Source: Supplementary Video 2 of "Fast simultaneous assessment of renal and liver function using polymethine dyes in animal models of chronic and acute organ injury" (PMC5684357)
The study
The authors test two fluorescent polymethine dyes, injected into the blood of rats and mice, as possible tracers of liver function (DY-780) and kidney function (DY-654), in healthy animals and in several models of organ injury.

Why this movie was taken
It follows DY-654 in the exposed left kidney of a living, anaesthetised mouse (male FVB/NRj), 24 h after acute kidney injury was induced by water deprivation and glycerol injections into the hind-limb muscles. A separate movie shows a control mouse. Single panel, confocal intravital microscopy. Red: DY-654, given through the tail vein during acquisition; the exact injection time is not stated. Blue: NAD(P)H autofluorescence, used to show the tissue, which consists largely of kidney tubules (walls of cells around a lumen) with vessels between them. Six frames per minute; the printed clock runs from 0 to 1990 s. A scale bar is drawn, but its length is not stated for this movie.

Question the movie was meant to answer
Where does the injected dye go in the injured kidney, and how does its distribution change over time?

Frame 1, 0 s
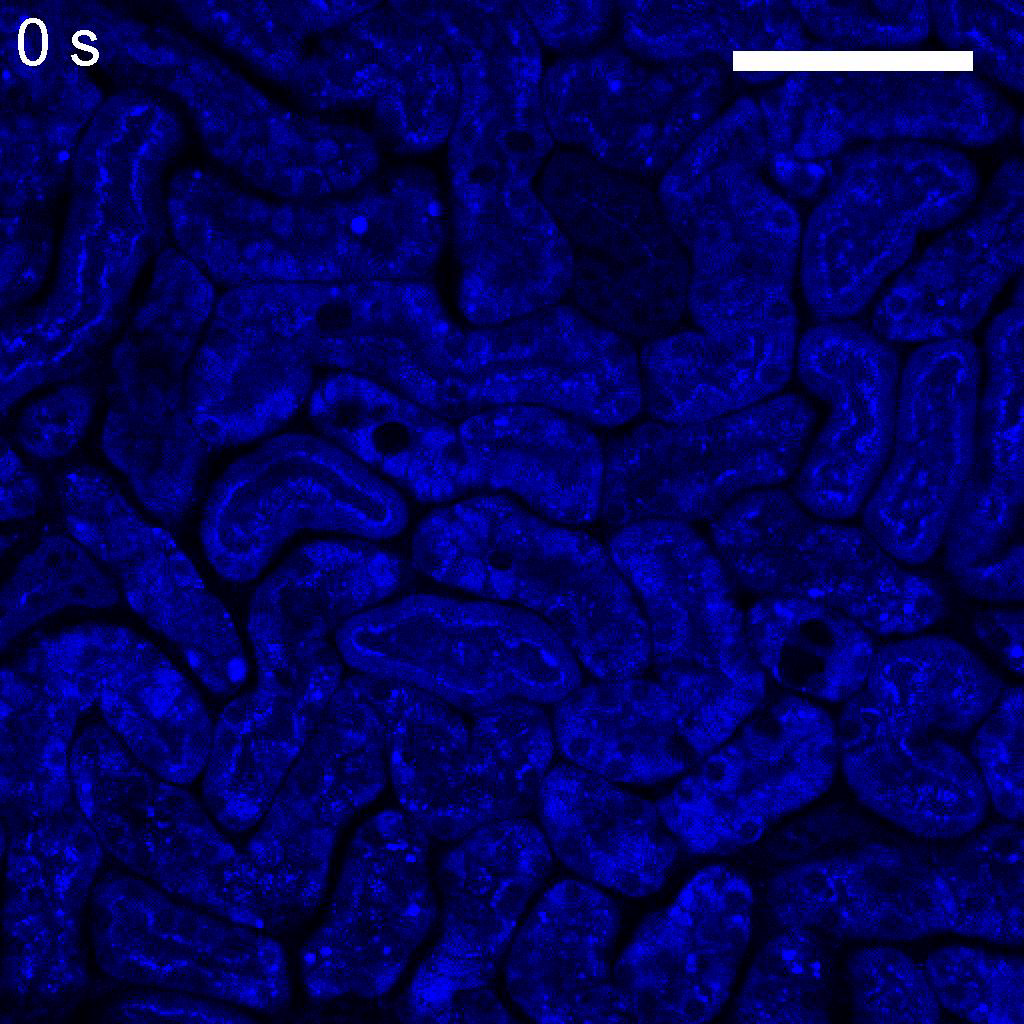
We are looking at the superficial cortex of a living kidney, packed with cross-cut, winding tubules that are probably mostly proximal. Their epithelial cells are rich in mitochondria, so NAD(P)H makes the walls glow, while the narrow dark seams between tubules hold peritubular capillaries and interstitium. Normally, plasma is filtered in the glomeruli, the filtrate flows down the lumens, and proximal cells reclaim solutes and protein across the brush border or secrete organic anions taken up from the capillaries. DY-654 will test these steps: it should reach the capillaries first, then show whether it is filtered into lumens, taken up by cells, carried away, or retained.

No dye signal is visible yet, so this is the baseline. The tissue is uneven; in other mice, brush-border loss, casts and necrosis are present 24 h after glycerol (PMC11381487). Some tubules keep an orderly wall with a bright apical line, but most have no clear open lumen. The control mouse starts with a group of wide-open lumens, yet many of its tubules are also closed to a slit, so closure may mean low flow and does not by itself show swelling or debris. A few tubules contain rounded dark cavities, perhaps vacuoles or dilated spaces, and scattered cells hold bright round bodies. One tubule profile is nearly dark. Similar dim profiles occur in the control, so it is probably a different nephron segment, although cell death could also lower NAD(P)H.

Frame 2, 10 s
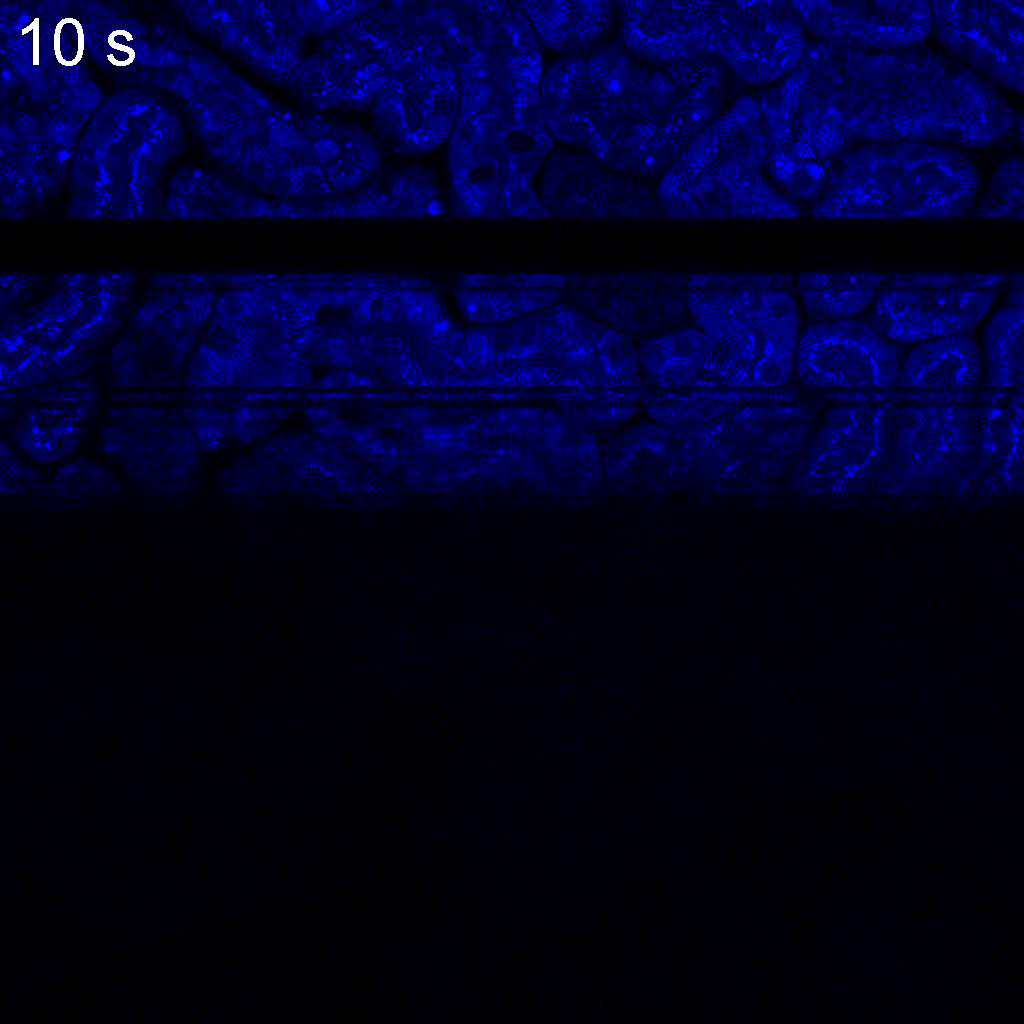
The tubules show no physiological response in this interval, and DY-654 is still absent from the capillary seams, the lumens and the epithelium. The NAD(P)H signal disappears across the lower half of the field and in a narrow band above it, but this is not cell death or a metabolic collapse: the losses run straight across tubules and vessels alike, following the scan lines rather than any anatomical border.

The likeliest cause is that the kidney moved out of the focal plane during the scan, perhaps with a breath or with handling for the tail-vein injection, although an interrupted beam could also explain part of it. Movement fits what can still be seen: the topmost tubules keep their walls and apical lines, while just above the blackout some profiles are cut differently, and the curved tubule with a crisp apical line has lost its earlier outline. The baseline reading therefore still stands.

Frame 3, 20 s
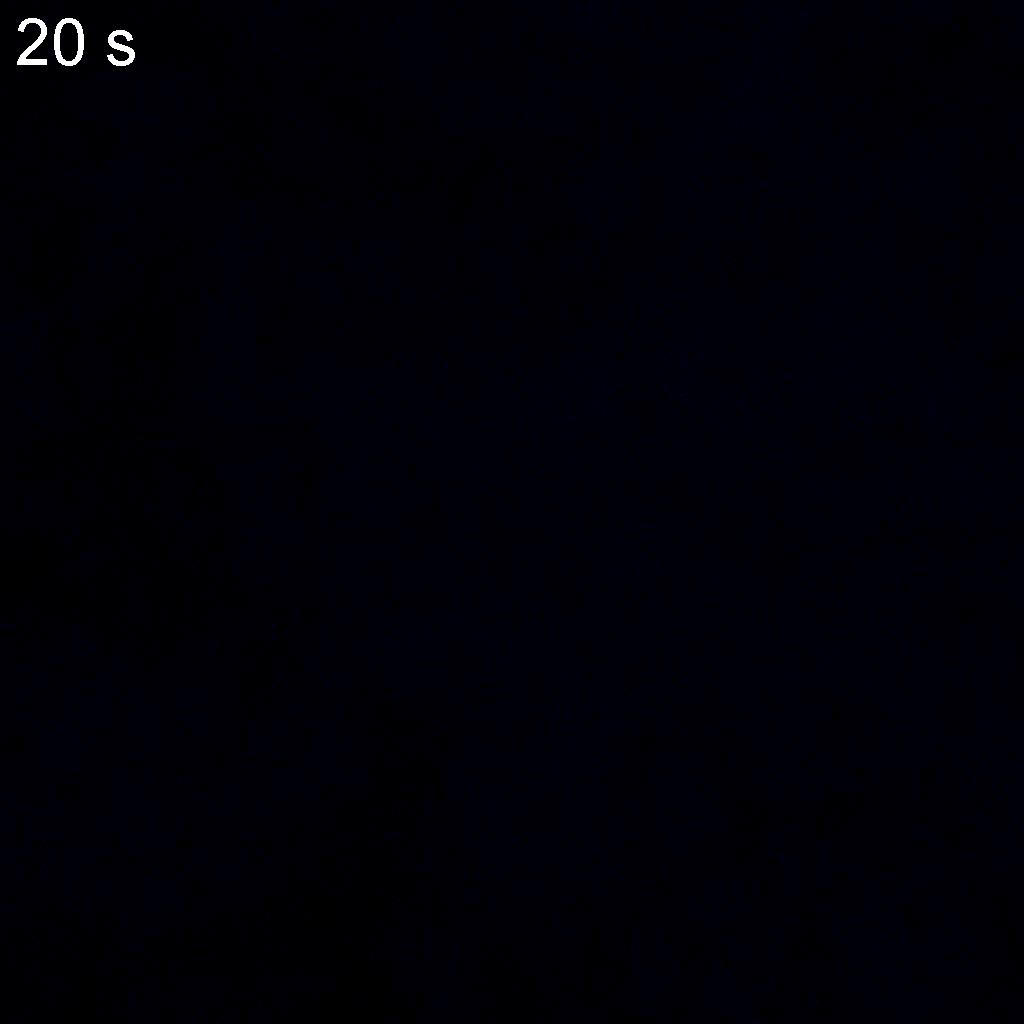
The kidney's response cannot be read in this interval, because the NAD(P)H signal is now lost from the whole field. Every tubule, healthy-looking or injured, has faded along with the seams between them within about 10 s. Dying cells would lose NAD(P)H tubule by tubule, and even a sudden stop in blood flow would not erase it: in other work, oxygen-starved mitochondria usually build up NADH and glow more.

The kidney has therefore most likely stayed out of the focal plane. A trace of diffuse haze without tubule outlines fits defocus slightly better than a fully blocked beam, but does not settle it. Handling for the tail-vein injection remains a plausible guess.

No DY-654 can be recognised, but with the tissue out of view this does not show that the dye has yet to arrive; a first pass through the capillaries could be missed. Likewise, the absence reported at 10 s holds only for the tubules still visible then.

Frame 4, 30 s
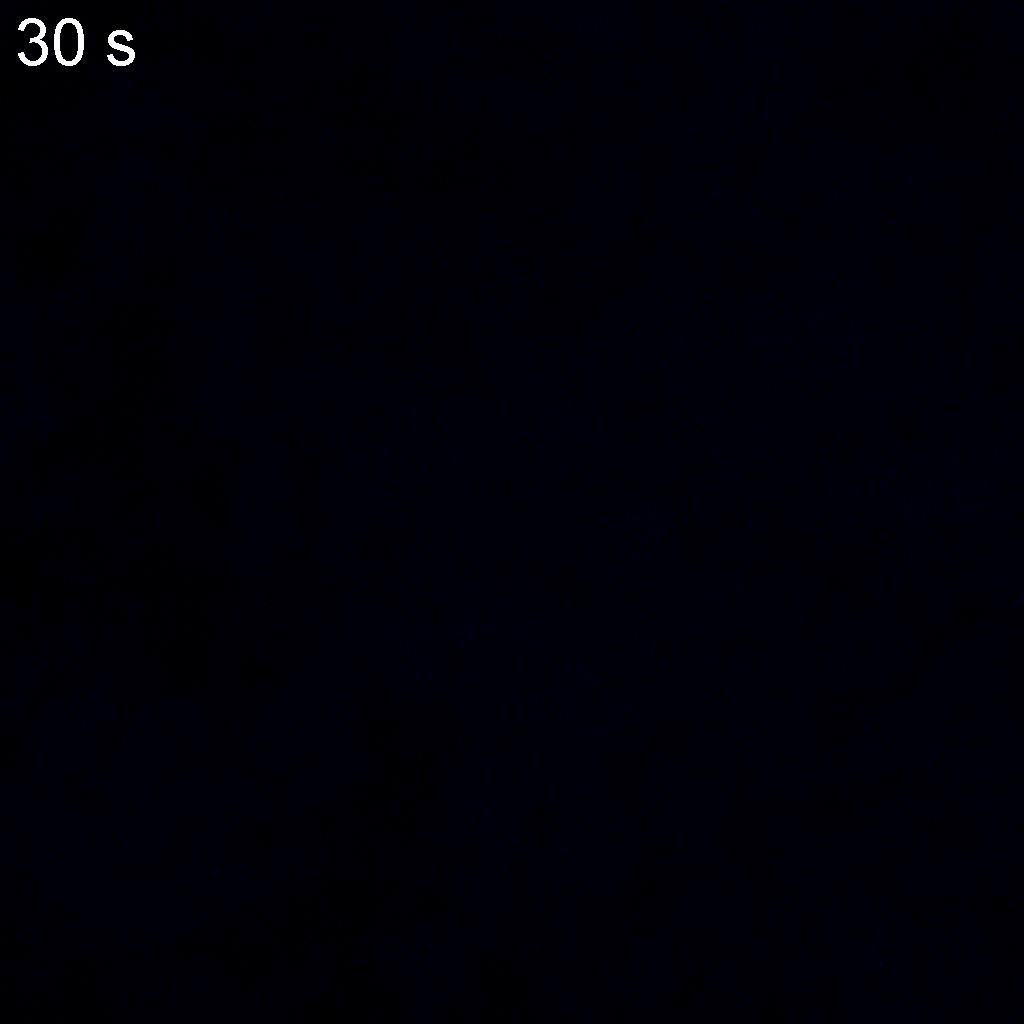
The kidney's handling of dye still cannot be read, because no tubule or capillary can be resolved and no DY-654 is recognisable. The very faint NAD(P)H-channel haze keeps roughly the same coarse pattern as 10 s ago, and the small differences are no more than noise, so there is no sign of metabolic recovery or decline.

That persistence suggests the kidney is resting in a displaced position rather than moving continuously, although stable background light could look similar. It also weakens the 10 s suggestion that a breath was responsible: an anaesthetised mouse normally breathes many times in 10 s, so a single breath would not hide the cortex across two successive frames. A lasting shift, perhaps from handling during injection, or an interrupted beam fits better. Blood flow and filtration may be continuing unseen, so the dye's arrival time remains open.

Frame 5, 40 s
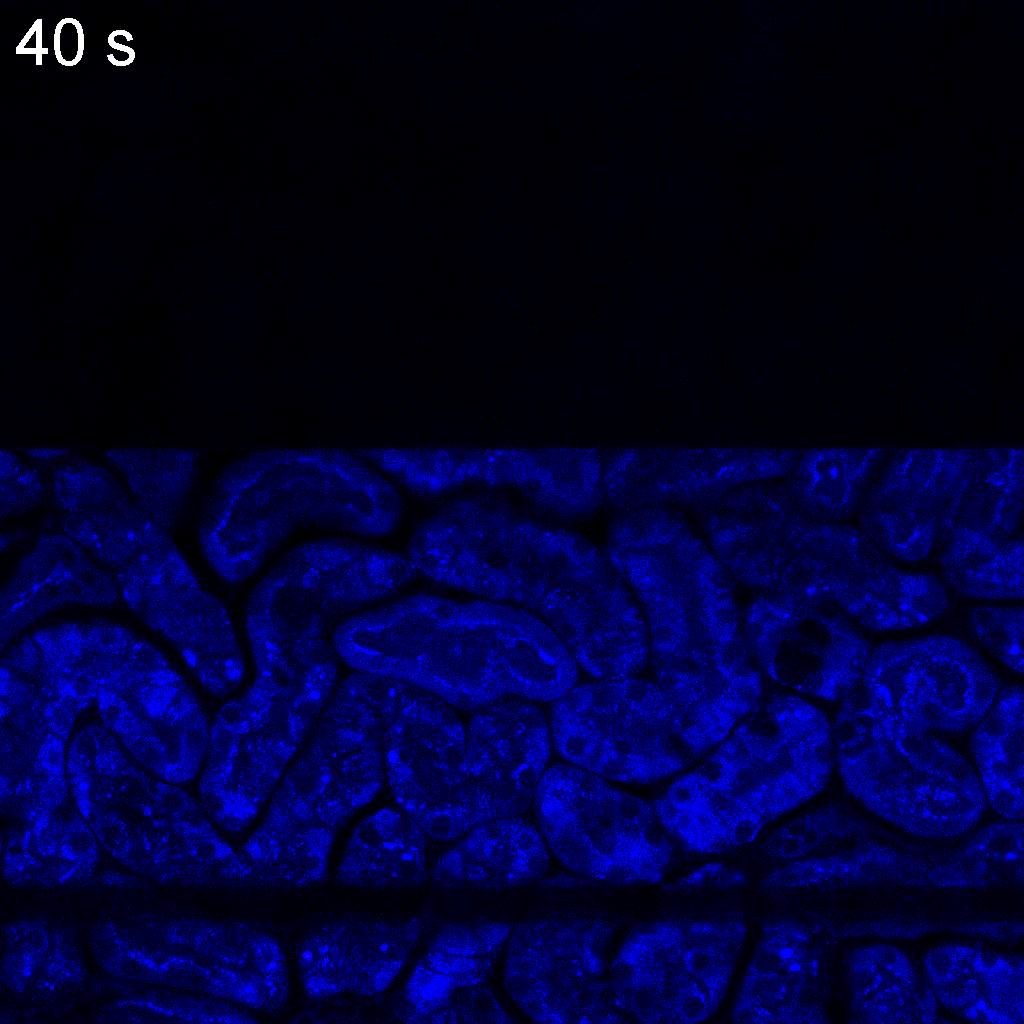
The injured tubules have kept their metabolism and architecture through the blackout: in the lower half of the field, epithelial walls again glow with NAD(P)H, many cells show dark round nuclei, and some tubules keep an apical line. One elongated tubule has such a line around a grey core rather than an open lumen, which could be retained debris or an oblique cut through its wall.

I now favour interrupted illumination or detection over the kidney displacement suggested earlier, because sharp tubules return along one straight scan line, whereas tissue drifting back would blur into focus.

The visible capillary seams and lumens still lack DY-654. Injected dye normally recirculates through a mouse within seconds and stays in plasma for minutes, so a complete pass hidden in the gap is now less likely. The dye is probably not yet injected or only just arriving, although very poor perfusion of this injured patch could also delay it.

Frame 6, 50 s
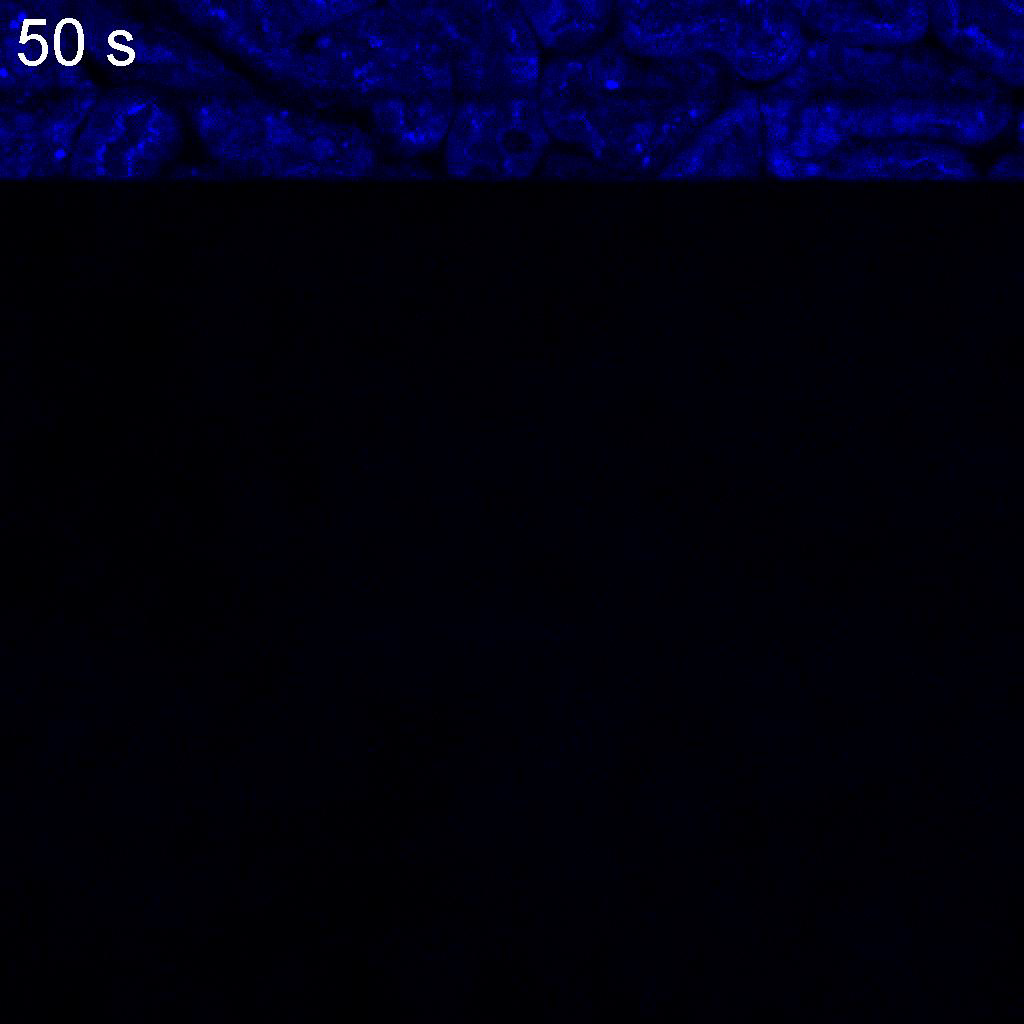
The injured tubules in the visible strip remain metabolically active, and DY-654 has still not reached the capillary seams, lumens or epithelium there. Their walls hold NAD(P)H, and several keep bright apical lines. One profile has a narrow, open lumen with an irregular bright border, so not every tubule here is collapsed or plugged, while a neighbour contains a round dark cavity that could be a vacuole or a small dilated space.

Below this strip the NAD(P)H signal stops along another straight scan line, cutting through sharply resolved tubules. That strengthens the case for interrupted illumination or detection, although an abrupt shift of the kidney remains possible; neither indicates metabolic failure.

Together, the regions visible at 40 and 50 s sample most of the field without dye. The injection has therefore probably not been delivered yet, but delayed perfusion, or arrival after the signal was cut, cannot be excluded.

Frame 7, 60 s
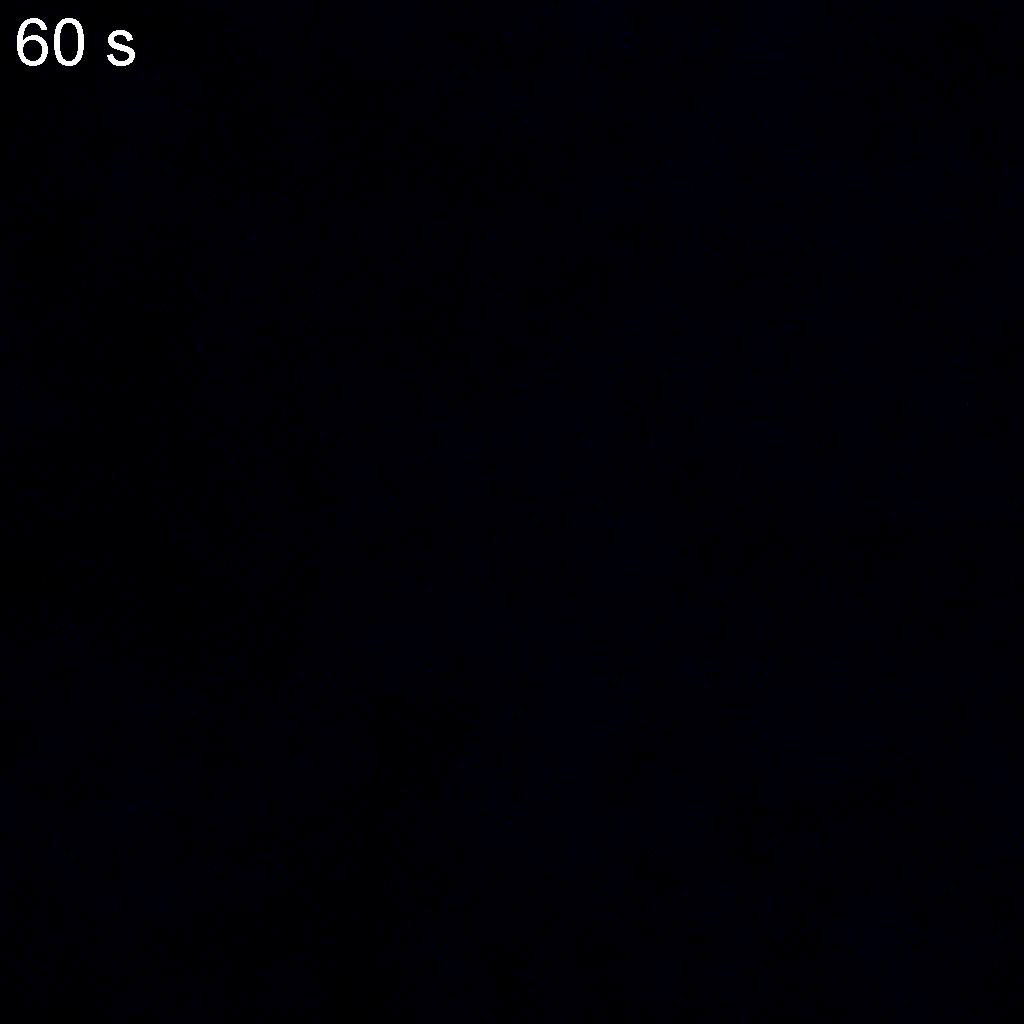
The kidney's handling of dye is again hidden: NAD(P)H signal from the last visible strip of tubules has gone, and no epithelium, lumen or capillary can be made out anywhere in the field. These same tubules came through the first blackout with their walls and nuclei intact, so this second uniform loss is best read as another interruption of imaging, not cell death or loss of perfusion.

The faint residual signal has only a coarse, patchy pattern that traces no tubule wall or capillary seam. Any trace in the DY-654 channel is at noise level and cannot be taken as dye reaching the blood.

The last usable view of this tissue, at the start of the 50 s scan, was dye-free. DY-654 could have entered the capillaries since then, and filtration could have begun unseen, so the next clear view may not capture its true moment of arrival.

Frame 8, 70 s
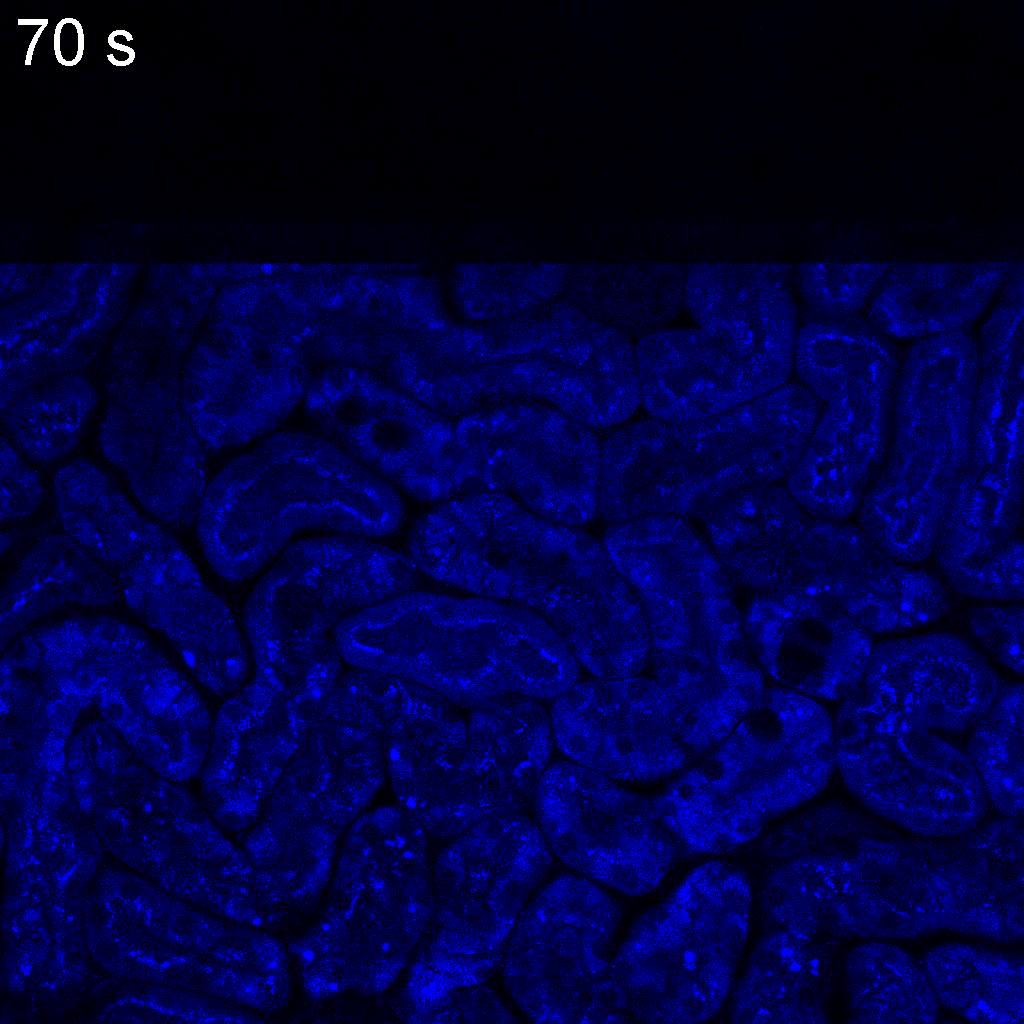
The tubules have come through the second gap with their epithelium still metabolically active, and DY-654 is still not detectable in their blood supply. NAD(P)H-bright walls are back across the lower three quarters of the field, resuming along a straight scan line as at 40 s, which again favours interrupted imaging over any tissue response.

The peritubular seams stay dark, with no dye in lumens or cells. This is the broadest view since baseline, so the arrival I allowed for during the 60 s gap now looks unlikely: plasma dye should have lingered. Injection is probably still to come, although poor perfusion could delay the signal.

Injury remains patchy. Several tubules have continuous apical lines around dim but not empty cores, perhaps brush border, debris or an oblique cut. Nearby, others hold round dark cavities or clustered bright bodies, possibly lysosomes, and two profiles are uniformly dim. These neighbouring tubules may therefore handle the dye differently.

